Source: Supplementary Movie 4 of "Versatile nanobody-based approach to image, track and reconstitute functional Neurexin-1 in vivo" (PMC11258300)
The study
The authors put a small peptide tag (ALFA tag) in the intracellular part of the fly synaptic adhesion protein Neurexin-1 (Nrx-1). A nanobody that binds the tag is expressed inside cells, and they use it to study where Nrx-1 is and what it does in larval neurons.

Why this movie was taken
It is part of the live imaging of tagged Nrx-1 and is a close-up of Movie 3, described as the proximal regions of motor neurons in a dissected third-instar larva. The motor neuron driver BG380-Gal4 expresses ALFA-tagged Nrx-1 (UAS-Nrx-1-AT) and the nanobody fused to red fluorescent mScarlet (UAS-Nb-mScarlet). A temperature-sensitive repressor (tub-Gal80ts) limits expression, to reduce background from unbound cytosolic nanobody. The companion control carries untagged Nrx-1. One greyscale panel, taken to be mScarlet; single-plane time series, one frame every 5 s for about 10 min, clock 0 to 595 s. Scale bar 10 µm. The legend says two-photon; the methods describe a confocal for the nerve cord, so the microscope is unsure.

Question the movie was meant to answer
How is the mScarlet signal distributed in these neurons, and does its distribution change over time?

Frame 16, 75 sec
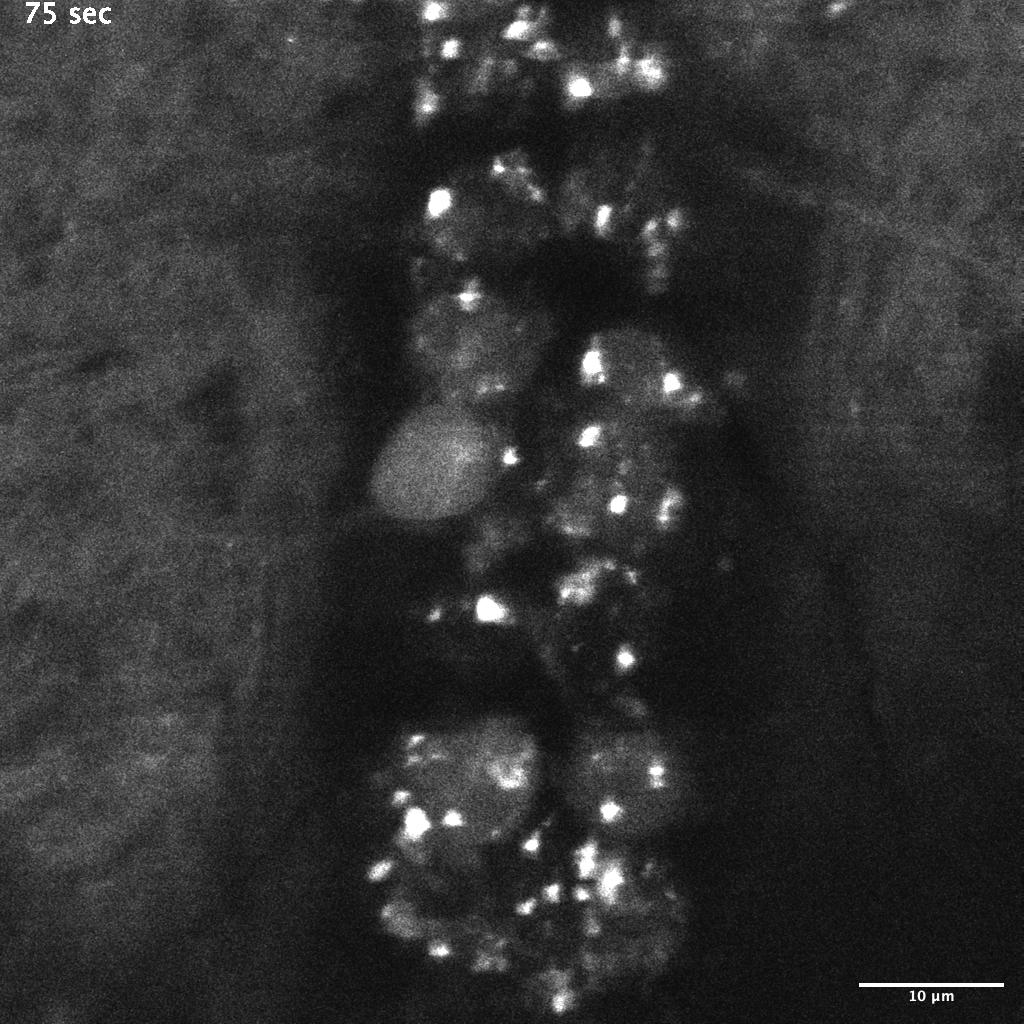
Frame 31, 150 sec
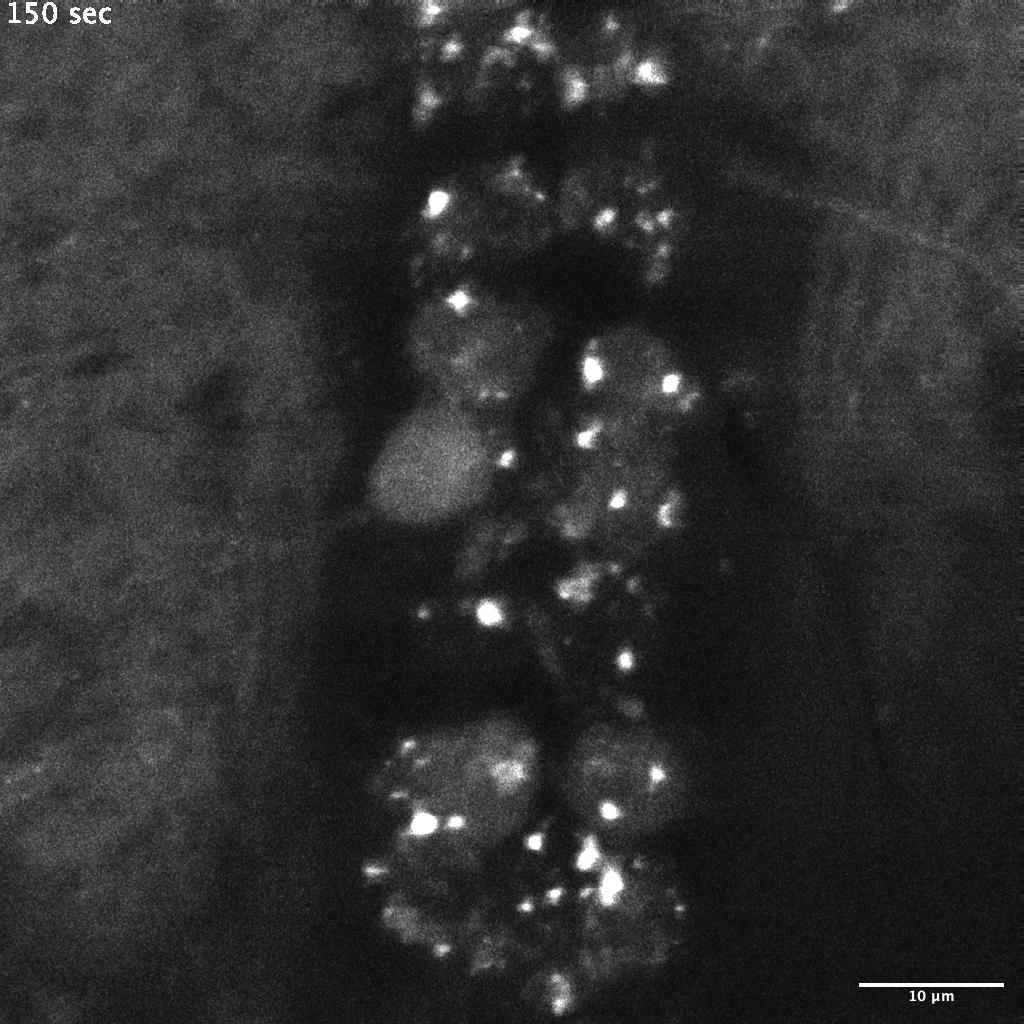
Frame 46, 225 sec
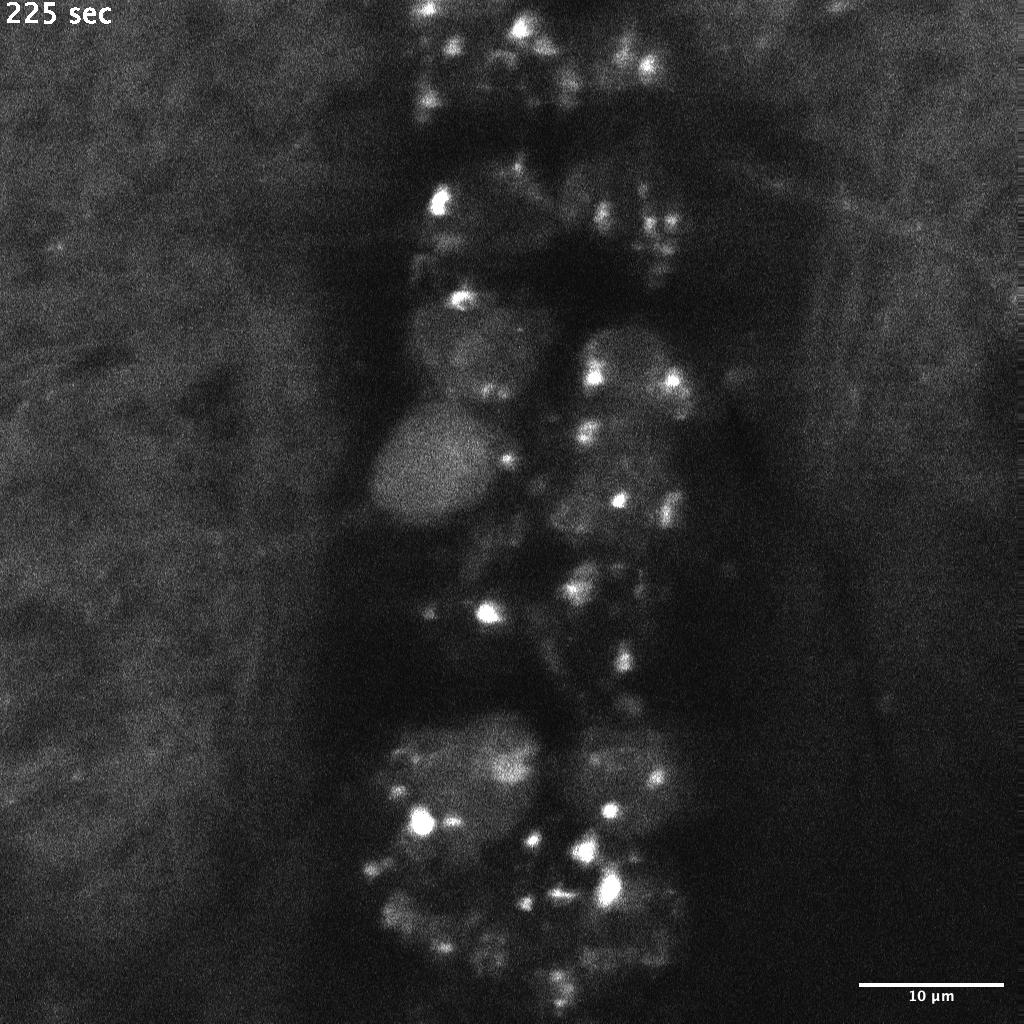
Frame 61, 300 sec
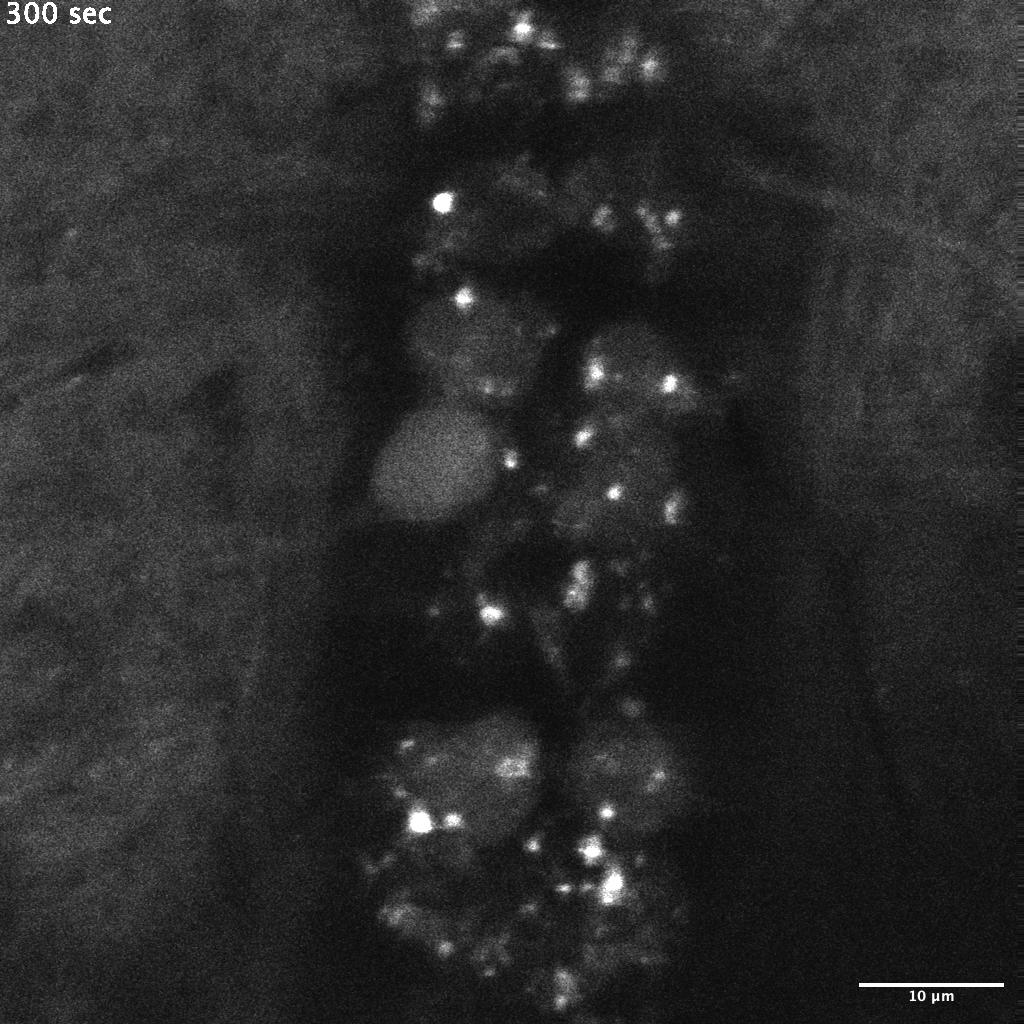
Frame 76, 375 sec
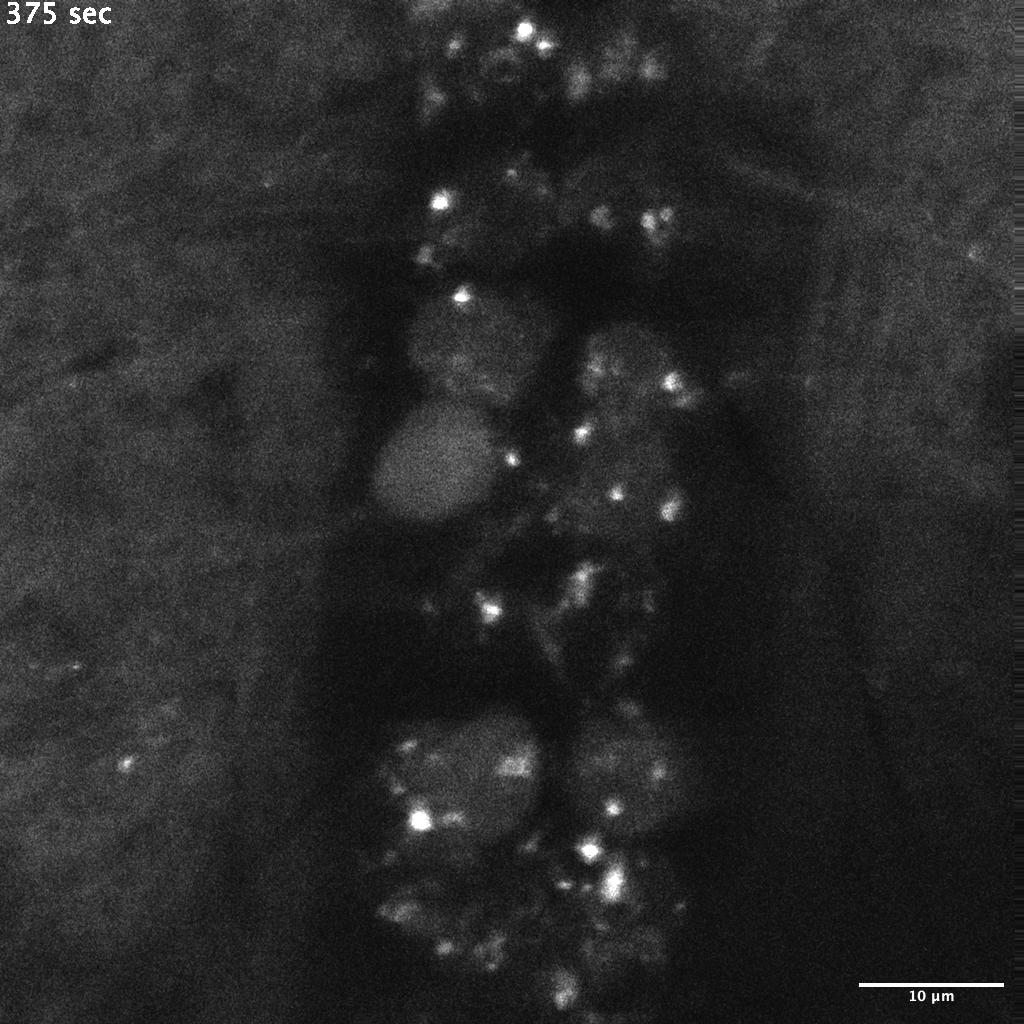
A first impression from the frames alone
Small tagged carriers run, pause and reverse in the neuropil while the large somatic compartments stay anchored. Frames: small mScarlet specks travel about 2-8 µm at roughly 0.15-0.35 µm/s, with pauses and at least one out-and-back path, while large puncta in somata hold their sites. Two specks travel one behind the other at 35-65 s, and the longest runs head toward the column. Knowledge: such paths and speeds fit motor-bound membrane, and the background control gives no comparable moving specks. Inference: Nrx-1 may occupy a large stationary somatic store and a small bidirectional traffic pool, possibly with substantial return flow. Neurites are not traced, so inward is not proven retrograde, and few runs were followed.

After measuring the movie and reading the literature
Tagged Neurexin specks shuttle both ways along neurites
In one fly larval nerve cord, a few small glowing specks of tagged Neurexin-1 travel along nerve fibres in both directions, stop, and in one case turn back; the paper already reports such moving vesicles.

What could not be tested comes first. There is no motor perturbation, organelle marker or traced neuron in these movies, so motors, vesicle identity and retrograde direction stay inferred. Two tests were weak: Movie 3 tracks do not exceed chance, and the untagged close-up gives one directed track at the strictest threshold against four here.

The moving specks are nevertheless real. In this one specimen, mScarlet spots appear along a few oblique fibre-like lines in the neuropil, with sloped paths, pauses and one out-and-back path in kymographs. Seven directed tracks were found where shuffled frames give 1.9, and four against 0.4 at a stricter threshold; the dimmest candidates are at chance, 16 against 13.2. Of the seven, three run towards the soma column, two away and two parallel. They cover 2-6 µm at 0.08-0.18 µm/s, slower than the first reader said; one bright speck covers about 7 µm at 0.21 µm/s. The pair at 35-65 s is visible, but the process holds at least two fibres.

Movie 1 shows long paths both ways and control Movie 2 none. Movie 3 shows moving lines by eye, probably in the same specimen. Movie 5 has no detections but is blurred. In Movie 6 planted specks are recovered and two thresholds are at chance, but raw detections are as many as here, so the control argument leans on Movie 2 and the paper.

'Anchored' somatic puncta are not confirmed. The brightest mostly stay, others shift, fade or leave focus; the median displacement of 1.7 µm in 71 puncta is an upper bound.

The likeliest explanation is motor-driven transport of carriers with overexpressed Nrx-1-AT. Moving aggregates or degradative organelles remain open. A somatic store exchanging with a traffic pool, and substantial return flow, were not measured.

The paper already reports this: mobile vesicles in the proximal regions, none in controls, arrowheads in both directions in Supplementary Fig. 16, and speeds of 0.24 and 0.20 µm/s in axon bundles. Neurexin traffic in both directions is known in worm and rat neurons. What is left is one speck that reverses on one path (frames 19-31), which the authors' motor-plus-sensory account would not explain. One event, sampled every 5 s, with a possible identity swap, is too little to build on.

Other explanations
1. Aggregates of overexpressed protein, or degradative organelles, carried by motors: for, bright somatic puncta under overexpression and the reviewer's same worry; against, 75% of somatic Nrx-1/mScarlet vesicles are Rab2-positive, but in fixed somata with active Rab2. About 35-40% as identity of at least part of the specks; compatible with motor transport. 2. Inward runs are anterograde traffic in sensory axons (authors' reply): against, 1 reversal on one path and a right-hand process traced into the dark band beside the midline somata; 1 case cannot exclude it. About 20% as sole cause of both directions here. 3. Noise or false linking: unlikely for bright specks (4 vs 0.4), though about 2 of the 7 tracks at threshold 18 may be chance; likely for most dim ones (16 vs 13.2). 4. Drift or focus: drift of about 0.3-0.5 µm is too small and would not move specks both ways; focus changes can make specks appear or vanish. 5. Diffusion or unbound nanobody clumps: under 5%; Movie 2 shows no paths, though the Movie 6 comparison is weak.

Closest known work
Nearest: PMC11258300 (source, opened): same genotype and same result; it measures speeds in peripheral bundles, not in the neuropil of Movie 4. Left as new: at most one speck reversing on a central fibre. PMC8827443 (opened, passages): C. elegans NRX-1::GFP trafficking in both directions in motor neuron commissures, localization dependent on UNC-104; different animal and tag. PMC6837583 (opened, passages): rat EGFP-Nrxn1α vesicles, motile and non-motile, both directions in dendrites and axons; culture. PMC8025234 (opened, passages): Rab2 precursor vesicles moving both ways in fly larval motor axons at about 0.4-1.1 µm/s; different cargo, mostly faster. PMC12772503 and PMC6640005: abstract only, not opened; fly dense core vesicle and Neuroglian traffic in both directions.

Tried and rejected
Dim tracks (threshold 14): at chance, dropped. Net inward bias: 3 in, 2 out, 2 parallel, dropped. Two of the tracker's in/out labels were reclassified as parallel because their end points differ mainly in y. Movie 3 as statistical confirmation: at chance, kept only as a visual repeat. Movie 6 as a strong negative: weakened by its 1 track at threshold 22 and its similar detection count. Movie 4 as an enlarged crop of Movie 3: neighbouring-pixel noise is nearly uncorrelated (0.07), so probably a separate zoomed acquisition of the same specimen. First Movie 3/5 tracking run returned nothing, redone on a cropped field. Somatic anchoring by greedy tracking: upper bound only.

